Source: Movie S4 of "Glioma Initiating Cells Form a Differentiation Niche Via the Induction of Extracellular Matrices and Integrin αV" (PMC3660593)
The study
The authors established glioma initiating cell (GIC) clones from tumours of malignant glioma patients. The clones are kept as floating spheres in neural stem cell medium, and 10% fetal calf serum (FCS) is used as the differentiation stimulus. The authors test what extracellular matrix proteins and integrins do in the response to serum.

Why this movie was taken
It belongs to a set in which GIC spheres were pre-treated for 30 min with integrin-blocking antibodies or integrin-binding peptides, then placed in serum-containing medium on non-coated dishes. Here the peptide is GRGESP, the control for the integrin-binding peptides GRGDTP and DGEA. Single panel, greyscale transmitted-light time-lapse on an inverted microscope with a CO2 incubation chamber; no fluorescent marker. The printed clock (read as h:min:s) runs from 00:00:00 to 21:59:34 over 75 frames, about 18 min apart if evenly spaced. No scale bar; which GIC clone is shown is not stated.

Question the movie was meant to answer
With the control peptide present, what happens to the sphere's shape and its cells during about 22 h in serum, and when?

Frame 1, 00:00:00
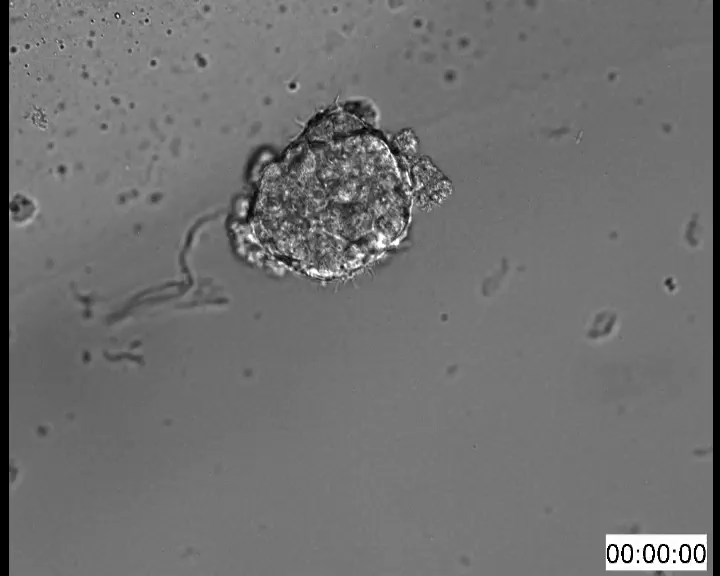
The glioma initiating cells are still held together as a compact floating-type sphere, with cell-cell adhesion dominating and no cell yet spread on the dish. In neural stem cell medium such cells normally stay clustered and undifferentiated. Serum changes this by supplying differentiation signals along with fibronectin and vitronectin, which coat bare plastic and can be gripped by RGD-binding integrins; the cells may also secrete matrix of their own. Engaged integrins link that matrix to actin and allow cells to spread and pull. GRGESP carries glutamate in place of the aspartate that integrins need, so it should leave these receptors free, and this sphere should show the serum response with adhesion intact.

At this moment the sphere has a sharply bounded, rounded outline and so tightly packed an interior that single cells are hard to separate. Short, fine spikes project from its upper and lower edges, probably filopodia or retraction fibres, so surface cells already have active actin protrusions or early contacts. Rounded bodies and granular clumps cling to its flanks and are probably loosely attached or dying cells. The long, blurred strand beside it could be a cell process, but a fibre of debris is more likely. The surrounding dish is free of spread cells, so any that appear later probably come from the sphere.

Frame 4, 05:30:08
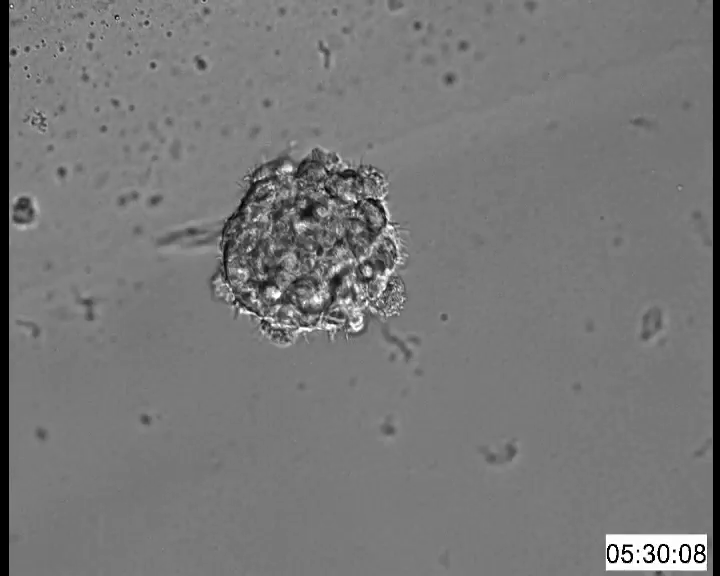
After five and a half hours in serum, the glioma initiating cells are still a cohesive sphere that has not anchored or spread. The sphere shifts and changes shape against fixed marks on the dish, looking angular near two hours and round again by about four, while its attached clumps change position. It is probably rolling or being remodelled, through weak, short-lived contacts or passive drift; with only one view every 100 minutes or so, the path between these states is unknown.

The cells themselves now look different: individual rounded cells bulge from the surface, so the once smooth outline is knobbly, and fine spikes ring more of the edge. Serum lipids could contribute, since LPA makes human neural progenitors round up and aggregate transiently through Rho kinase, peaking near five hours (PMC2621239), but nothing here reports that pathway; cell-cell adhesion may also be loosening, and a rotated view or different focus could add to the effect. The spikes are probably filopodia probing for matrix, without lamellae yet. With integrins presumably free, this looks like a lag before stable adhesion.

The strand lay free of the sphere before shifting beside it, supporting debris over a cell process.

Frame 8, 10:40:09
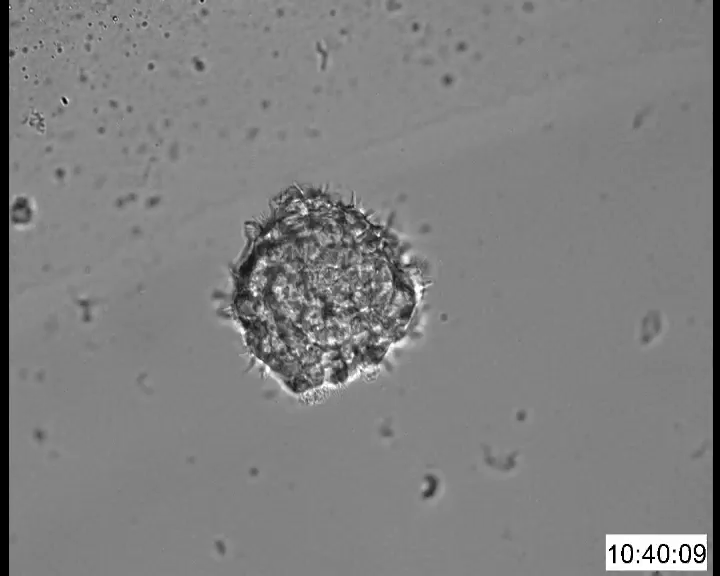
The glioma initiating cells are still in the pre-spreading lag, but their surface is shifting from rounded bulges to protrusions. Cells bulged most at about seven hours, one standing out as a smooth round body. By nine hours the larger bulges remained mainly at one end, and by ten and a half hours the cells formed a more even contour again. The cells probably tightened back together, although a rolled or refocused sphere could look similar. This weakens my earlier suggestion that cell-cell adhesion was loosening.

Spikes now project around most of the circumference, and some on the flanks are thicker and blurred, so they lie at another height. They are probably actin-rich filopodia or short processes sampling serum-coated plastic, but contact with the dish cannot be confirmed. The sphere moved mainly between seven and nine hours, then only slightly, which may mark early tethering. No lamella or spread cell has appeared, so firm integrin-based traction is not yet evident.

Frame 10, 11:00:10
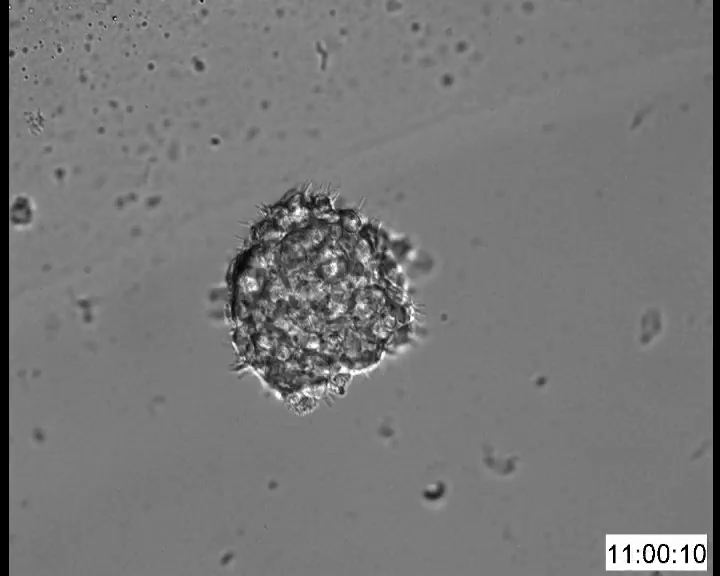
The glioma initiating cells are rounding up at the sphere's surface again, while the sphere stays cohesive and nearly in place. Over these 20 minutes the even contour becomes knobbly, and individual domed cells now stand out across the face of the sphere. The granular clumps at its lower end and on one flank also project further. Marks on the dish stay about as sharp, so a focus change alone is unlikely; a small roll could still have brought different cells into view.

Cortical actomyosin contraction and shifting cell-cell contacts could produce such bulges, but neither is visible directly. The earlier smoothing now looks like a brief pause in a fluctuating surface rather than lasting recompaction.

The paired, out-of-focus processes on one flank keep nearly the same position, which argues against a large roll and might reflect weak tethering. Fine spikes remain, but no cell extends a lamella or leaves the sphere, so spreading still has not begun.

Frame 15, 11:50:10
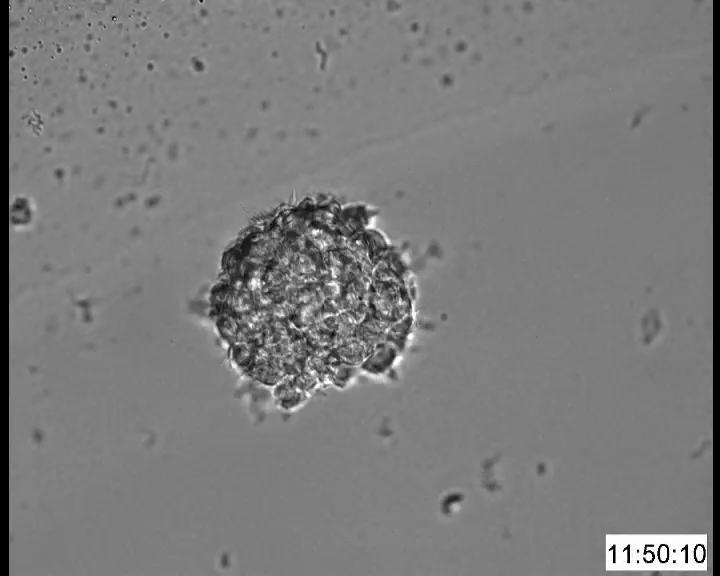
The glioma initiating cells are probably beginning to settle onto the dish, with the sphere widening while staying cohesive. Its outline turns angular for the first 20 minutes, then by half past eleven becomes broader and slightly shorter, and it stays that way. Most of the gain is on one flank, while the opposite edge hardly moves, which fits modest flattening, although a roll presenting a different profile could contribute.

Blurred processes persist on both flanks, and new ones appear beside the clump at the lower end. They lie outside the focal plane, perhaps nearer the dish, where integrins could engage serum-derived matrix. The pair on the widening flank moves outward with the edge, so it is either extending or being carried; this weakens my earlier suggestion that it was a fixed tether.

Surface cells keep rearranging: one becomes dark and pointed at the upper shoulder and another bulges from the lower flank. No cell has left the sphere, and no clear lamella is visible.

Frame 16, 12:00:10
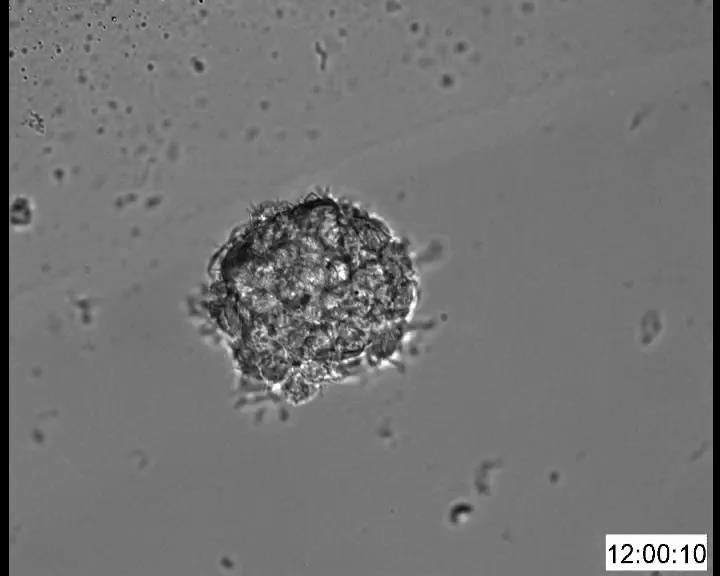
The glioma initiating cells are extending more processes around the base of the sphere while its body stays cohesive, as expected if they are beginning to grip the dish. Within ten minutes, blurred stubs beside the lower clump become several distinct rod-like projections, and others lengthen or sharpen on both flanks, one reaching toward a small particle on the dish. Actin-driven extension onto serum-coated plastic is the likeliest cause, although contact and integrin engagement cannot be seen, and a slight focus shift could sharpen them.

The surface cells rearrange too. The pointed cell at the upper shoulder and the domed cell on the lower flank no longer stand out, and a dark, smooth contour with fine spikes beyond it now crosses the upper side. Cells may be flattening against one another, or a small roll may have exposed a different face; the lower clump and the upper flank process stay close to their places, arguing against a large one.

Overall width barely changes, so the body has not spread further, and no cell has left.

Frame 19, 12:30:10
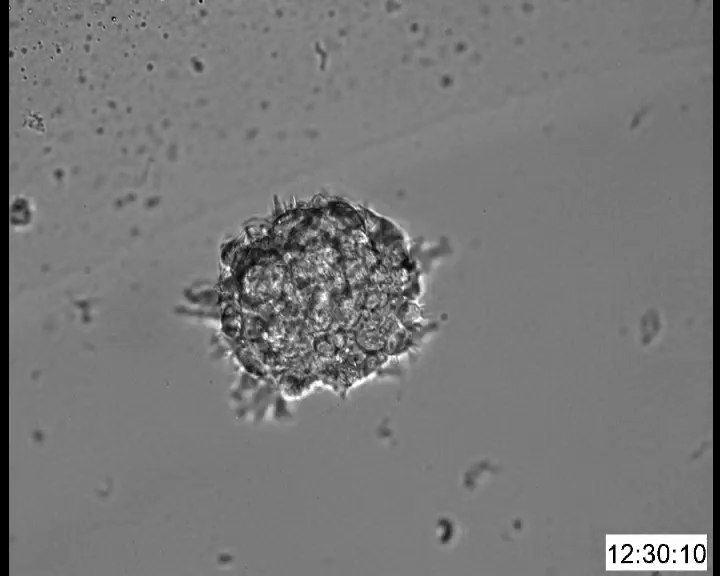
The glioma initiating cells are pushing broader processes out from the base of the sphere, probably the first sustained grip on the dish. Beside the lower clump, the separate rods become a fan within ten minutes, one with a swollen, club-like end, and the fan persists in much the same place to half past twelve. The processes on the opposite flanks also persist: one set lengthens into a near-parallel pair, and the upper one on the other side gains a forked tip. Loose particles drift nearby while these processes stay put, which favours anchorage over passive carriage, though adhesions cannot be seen.

The body keeps its width, so the outgrowth comes from the base rather than from general flattening. Its lower edge, where the rounded clump stood out, becomes scalloped with a pointed tip, perhaps because actomyosin tension pulls the margin inward between anchored points, although shifting surface cells could do the same. Rounded cells again stand out around the rim, so the smoother upper contour I noted was not lasting flattening. No cell has left the sphere.

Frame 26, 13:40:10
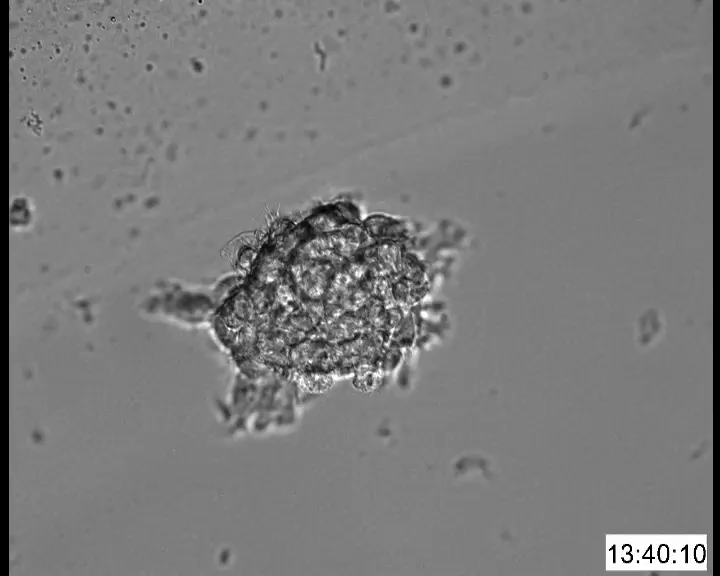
The glioma initiating cells have begun to spread, turning slender processes at the base of the sphere into broad, cell-sized extensions. By about ten past thirteen the fan beside the lower clump reaches farther out, and within another 20 minutes it fills in as a sheet with a lobed front. The parallel pair on one flank thickens into a single tapered extension with a dark, swollen middle, probably a cell body moving out along the process. What I called processes may therefore have been the leading edges of emerging cells.

Extensions also lengthen on the opposite flank, so the grip is multidirectional. The sphere becomes angular, drawn to a point at the tapered extension, as expected if integrin-anchored cells pull through actomyosin on neighbours still held by cell-cell adhesion. Overall flattening is slight. Rounded cells, fine filaments and two granular clumps remain at the rim, so upper surface cells lag behind those near the dish. No cell has detached.

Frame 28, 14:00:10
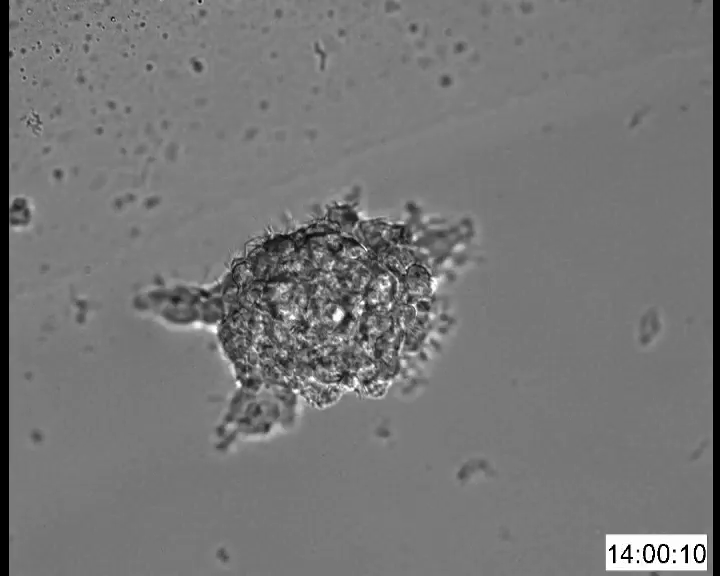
The glioma initiating cells are spreading from more of the sphere's circumference, with cell bodies probably following the leading processes onto the dish. The tapered extension lengthens slightly and by 14:00 resolves into beaded, cell-sized segments reaching back to the sphere, suggesting that at least two cells are moving out in file, still joined to each other. The lobed sheet beside it first extends a thin spike, then narrows into a tapered, forward-pointing shape with a granular centre, as if cells are polarising behind a dominant protrusion.

On the opposite side, the upper extension broadens and reaches farther, the flank below becomes fringed with short projections, and a new pointed one appears at the top. Such widespread outgrowth fits free integrins gripping serum-derived matrix, though adhesions remain unseen.

The body loses its point and becomes rounder, so the angular pull I described was transient; cells moving into the neck may have relieved the tension, or the sphere may have turned slightly. No cell has separated.

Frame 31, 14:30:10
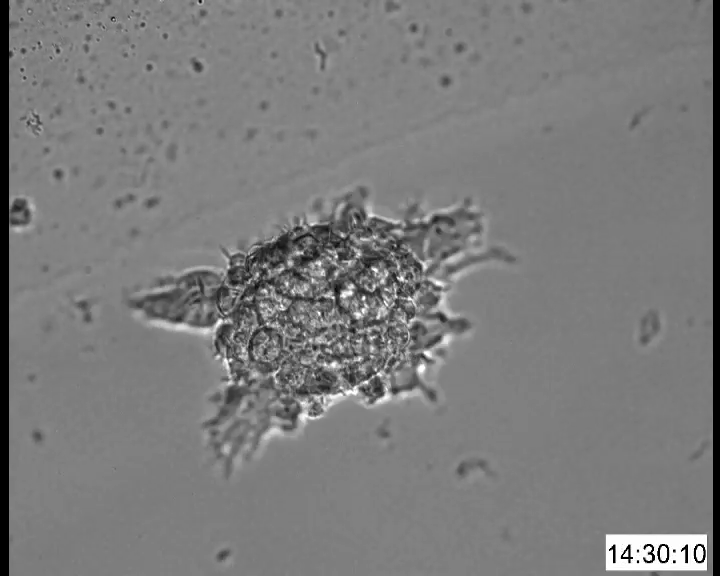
The glioma initiating cells are widening their hold on the dish, with cell material filling in behind the leading processes while the sphere stays cohesive. The beaded file on one flank becomes a smooth wedge by 14:20; its base widens but its tip barely advances, so cells are probably feeding out of the sphere and spreading side by side. On the opposite side, a thin process beneath the upper extension lengthens over the first 20 minutes and then stalls, while the extension itself broadens. The fringe below it resolves into separate tapered processes, one forked, by 14:30; slightly sharper focus may contribute.

The lower extension briefly shows an elongated, cell-shaped body, then splays into several parallel fingers. This corrects my suggestion of one dominant protrusion: its cells are still probing along a broad front, probably through actin-driven extension and integrin anchorage.

The body does not measurably shrink, as expected if few cells have left it so far. Domed cells and fine spikes persist on top, and no cell has detached.

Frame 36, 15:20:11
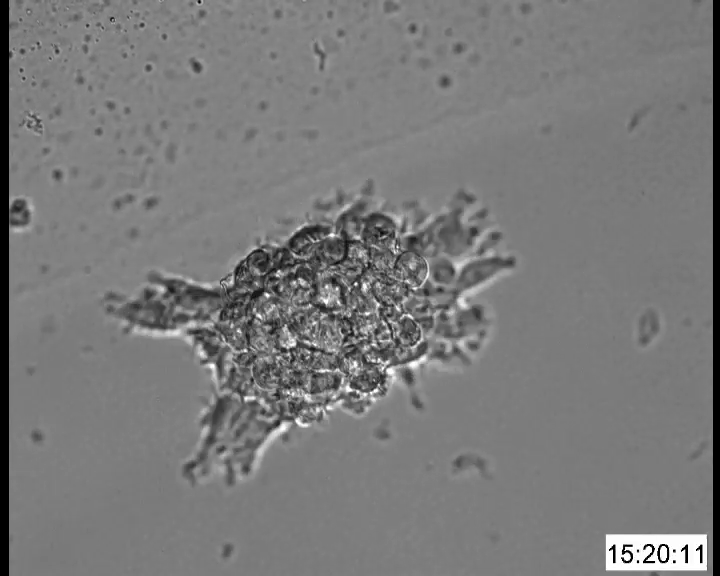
The glioma initiating cells are now moving whole cell bodies onto the dish, filling the sectors between their first footholds. Beside the upper right-hand extension, the slender process keeps its tip almost fixed while it thickens into a spindle, with a rounded cell appearing behind it by 15:20. A cell has probably moved out along an anchored process. The separate tapered processes below merge into a lobed sheet, while the lowest forked one shortens, so some contacts are given up.

The wedge on the opposite flank advances again, sending out a thin spike at 15:00 and then branching, so its stall was temporary. The lower extension narrows, then broadens after 15:00, and cell material begins to bridge the gap between it and the wedge. The curved margins between extensions fit actomyosin tension between integrin anchors.

The sphere's body hardly shrinks, but its cells dome out more individually, perhaps through contraction or looser cell-cell adhesion; focus may contribute. No cell has detached.

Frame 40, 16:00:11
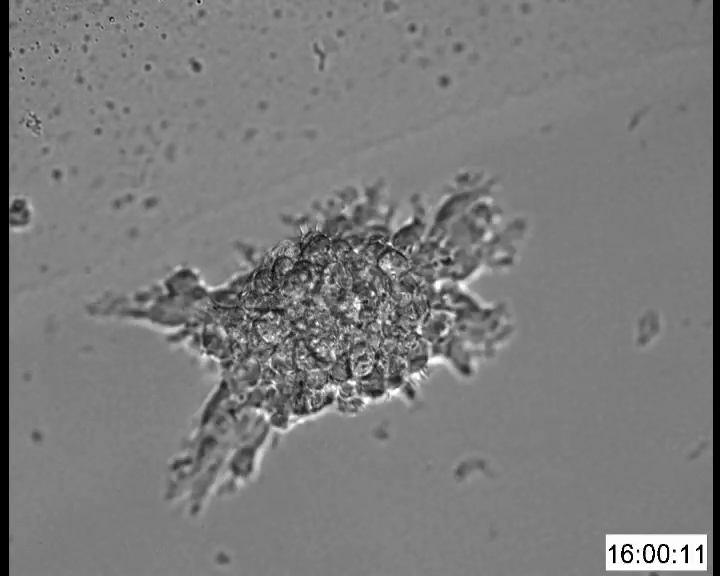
The glioma initiating cells are pushing their outgrowths farther onto the dish as groups, still connected to one another and to the sphere. The lower extension advances steadily and resolves into several elongated cells side by side, consistent with collective migration with cell-cell adhesion retained. The wedge on the opposite flank carries near-parallel branches until 15:40, then narrows by 15:50 into a long leading spike, with a dark, rounded cell body bulging behind it at 16:00. Such switching suggests that actin protrusions compete until one dominates.

The spindle I described loses its separate outline as the upper right-hand group broadens, while the lobed sheet below sends out a pointed cell by 15:40. A deep notch persists between these groups, and the concave margin beside the wedge stays open, so neighbouring sectors have not fused. Short processes also spread along the top edge, previously the least active side.

The body stays thick, and the domes on its surface look smaller by 16:00, though rearrangement or focus could explain that. No cell has detached.

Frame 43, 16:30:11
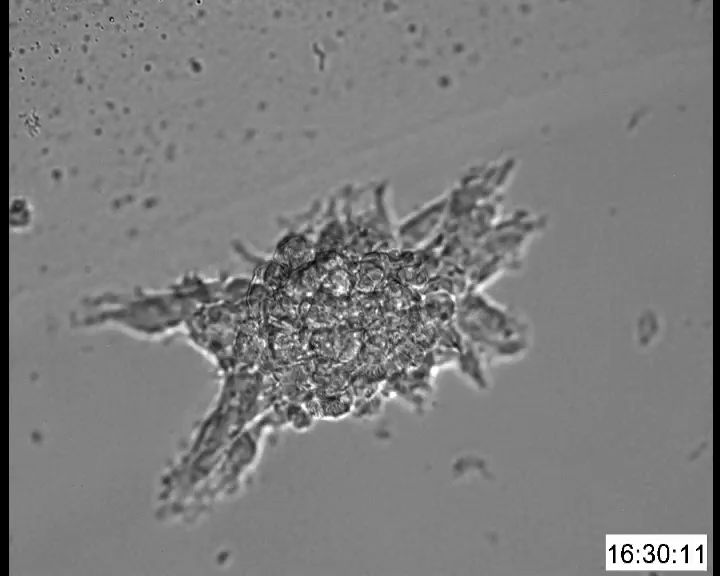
The glioma initiating cells are elongating on the dish, so outgrowths that were lobed groups now show individual spindle-like cells, probably polarising as actin drives the front forward and integrin anchorage lets the cell body stretch. In the left wedge, the rounded body behind the spike flattens by 16:10 and is drawn into the band by 16:20. A second tip lies beside the first at 16:30, so the single dominant protrusion I described did not last.

The upper right-hand group changes most, going from a blunt front to two long, pointed tips with clear slits between cells near its base. Below it, the lobed sheet resolves into a broad cell and a separate pointed one. Processes also lengthen along the top edge, while the lower extension advances only slightly.

The dense core narrows on the wedge side, where flatter cells now surround its base, consistent with cells feeding outward, though a small roll could contribute. Domed cells stand out again on the upper shoulder, so their earlier shrinkage was temporary. No cell has detached.

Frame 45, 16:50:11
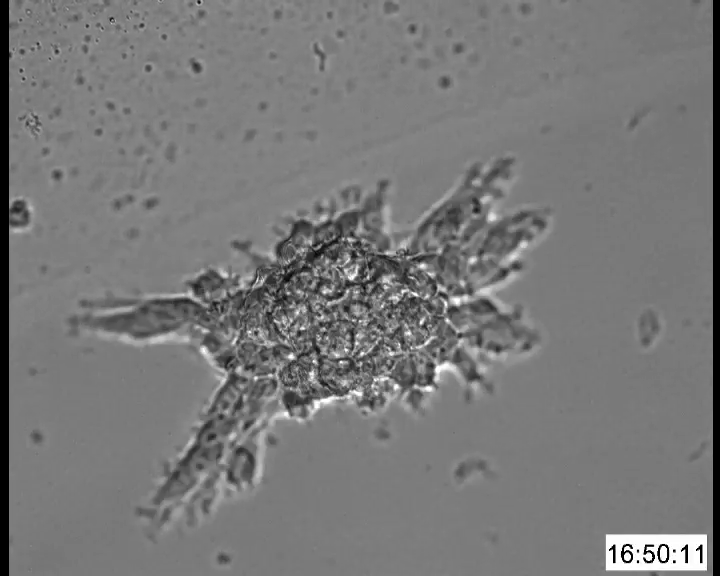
The glioma initiating cells are feeding out of the sphere into a widening skirt of flatter cells around its base, while those on the dish elongate into spindles. The dense core becomes shorter and its lower edge draws in, with flatter cells exposed between it and the lower-left extension and dark cells emerging along the top edge. Domed cells stand out most at 16:40, especially on the right, then merge into a more even contour by 16:50. Surface tightening or a focus shift toward the dish could contribute, so lost height is not proven.

In the left wedge, a smooth tapered cell dominates beside one thin parallel process, and a rounded cell group separates from its base, probably lagging in the move outward. The upper-right group splits further into two pointed lobes. The lower extension advances slightly as separate spindles, with one rounder cell trailing. Adhesion to the dish is probably starting to win over cell-cell cohesion within the outgrowths, yet no cell has detached.

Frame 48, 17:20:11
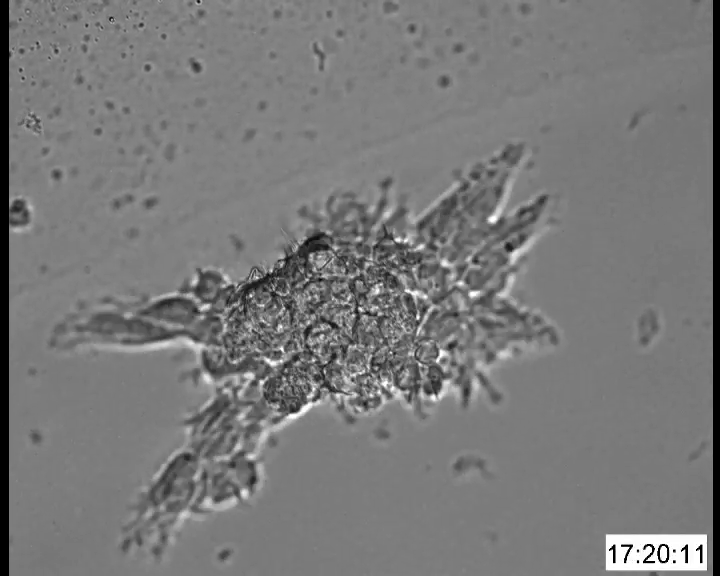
The glioma initiating cells at the front are pulling farther from the sphere and sorting into leaders and followers, while still joined to it. In the left wedge, the tip advances in every ten-minute step as a second spindle becomes distinct behind the first, consistent with cells moving out in sequence. In the lower extension, a boundary appears by 17:10 between leading cells and a streaky neck; by 17:20 two broad bodies bulge beyond it, with branched processes ahead. Leaders are probably using integrin traction against cell-cell adhesion, with the neck stretched between them and the sphere.

The upper-right lobes stay blunt at 17:00, then taper into sharp points with a deep cleft, and the neighbouring right-hand group also becomes pointed. Flatter cells are exposed there as the dense core's right margin recedes. The core also shifts toward the wedge, and a dark, spiky contour returns on its upper left, so uneven pulling, a tilt or changed focus may contribute besides cell outflow. No cell has detached.

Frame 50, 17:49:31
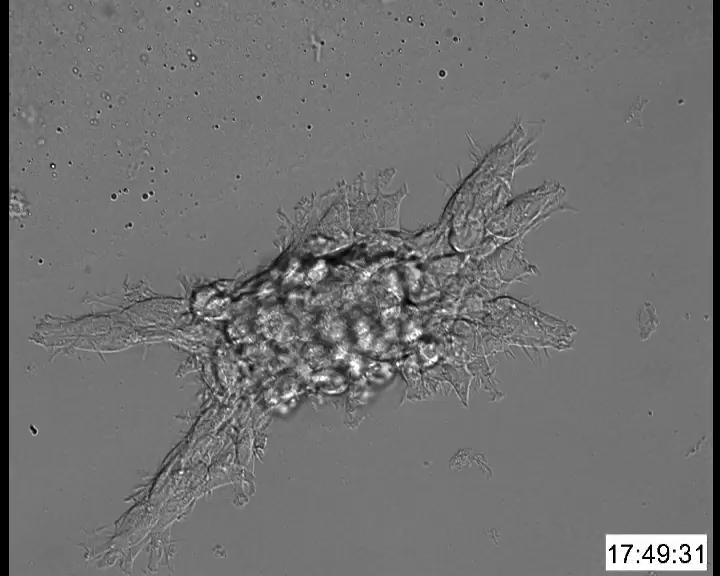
The glioma initiating cells are firmly spread on the dish and still streaming outward from a thick, cohesive core. With focus moved down to the dish at 17:49, the outgrowths appear as thin, flattened cells bordered by fine filaments, probably filopodia and retraction fibres; the core is blurred, so it still stands well above them. Along the top and lower-right edges, cells have webbed lamellae with concave margins between pointed tips, consistent with actomyosin tension between integrin anchors. The rods and fringes I described were therefore probably parts of such sheets, and thin lamellae may have been missed earlier.

Real advance precedes the refocus: by 17:39 the left wedge, lower extension and upper-right lobes had all lengthened. In the lower extension, one leading cell stretches ahead while its partner lags on the flank, and by 17:49 elongated cells form a continuous band back to the core. This favours followers filling the neck over its stretching towards rupture. No cell has clearly detached.

